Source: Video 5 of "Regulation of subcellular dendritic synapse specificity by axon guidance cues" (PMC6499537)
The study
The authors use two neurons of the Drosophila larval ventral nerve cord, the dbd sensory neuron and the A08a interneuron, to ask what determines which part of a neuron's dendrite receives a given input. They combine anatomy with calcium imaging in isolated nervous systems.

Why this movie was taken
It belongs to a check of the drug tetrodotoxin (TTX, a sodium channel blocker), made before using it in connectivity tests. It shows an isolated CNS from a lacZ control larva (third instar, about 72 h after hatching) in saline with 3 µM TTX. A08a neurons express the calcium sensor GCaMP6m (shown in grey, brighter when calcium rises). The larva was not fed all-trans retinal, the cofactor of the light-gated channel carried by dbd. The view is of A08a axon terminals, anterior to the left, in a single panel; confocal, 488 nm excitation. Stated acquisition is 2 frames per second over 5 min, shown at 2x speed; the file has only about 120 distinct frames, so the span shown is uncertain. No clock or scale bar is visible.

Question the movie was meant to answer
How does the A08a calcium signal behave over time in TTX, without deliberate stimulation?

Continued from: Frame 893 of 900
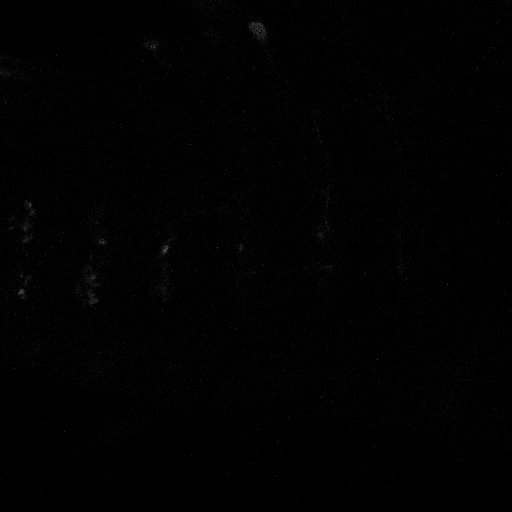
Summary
A08a interneurons receive stretch information from dbd. Normally, sufficient input makes them spike, and spikes reaching the axon terminals open calcium channels, so GCaMP6m brightens. TTX should block the sodium spikes of A08a and of the neurons driving it, while sparing calcium channels, transmitter receptors and calcium-clearing pumps. Without retinal, dbd's light-gated channel should also be largely non-functional.

Throughout the movie (about 120 samples, about 1 min if the stated 2 frames per second holds), A08a terminals stayed at a low, steady calcium level. From frame 1 through frames 121, 345 and 601 to frame 893, the same boutons stayed visible in successive segments. None showed a sustained rise and decay, and no activity passed between segments. Averaged over five samples, no whole cluster left its slow baseline by more than about 8%. The cell body and its neurite showed no sustained rise either. Small flickers, including one brief brightening in the first cluster (frame 519), reversed at once and were not shared between segments, as noise would behave. A few parts changed slowly in opposite directions (the first cluster's lower boutons up by about a quarter, the third cluster's lower part down by about a fifth), most likely because the tissue moved or tilted slightly; there was no general calcium loading or bleaching. Spike block most simply explains this quiet.

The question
In TTX without deliberate stimulation, the A08a calcium signal stays essentially flat. The movie answers this descriptive question clearly for this one preparation: frames 1, 121, 345, 601 and 893 show matching levels, and the frames between them (notably 39, 241, 503, 735 and 849) show no sustained event. Single spikes, small local signals or very brief events between samples could be missed.

Whether TTX causes the silence needs a comparison. In the study's drug-free control (Video 4, same genotype class, also without retinal), sampled the same way, A08a terminals rise and fall in sequence along the cord about five times in the same number of samples, by up to about fourfold, with no more than about 32 samples between events. Such swings would stand far above the noise here. A chance pause is therefore unlikely, and A08a does join the spontaneous rhythm when spikes are allowed. However, the two movies show different larvae. This one has no drug-free period and no test that the cells can still respond, so an idle or unhealthy cord is not fully excluded.

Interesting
1. One spot in the third cluster remains brighter than its neighbours throughout. It could be a larger, sensor-rich bouton (fairly likely) or a site of higher resting calcium (less likely). Co-expressing a calcium-insensitive fluorophore and measuring the ratio would separate these.

2. Terminal signal is stronger and more clustered at one end of the row. That end is stated to be anterior, but the cord narrows, the segments shorten and the nerves slant toward it, as they do toward the posterior end in the drug-free control. The view is therefore probably reversed, and the brighter terminals probably posterior. The gradient could reflect bouton number, expression, resting calcium or focal depth. Image stacks with a membrane marker and an active-zone marker would test it.

3. A faint process runs along the cord between the dimmer segments (frames 1, 345, 601, 893) and appears to meet the inner end of a neurite from a lateral cell body. Similar paired processes appear in the drug-free control and in Video 2, so it is probably a regular part of A08a rather than a stray cell, though its identity is not proven. Single-cell labelling or comparison with the connectome would identify it, and drug-free imaging would show whether it is active with A08a terminals.

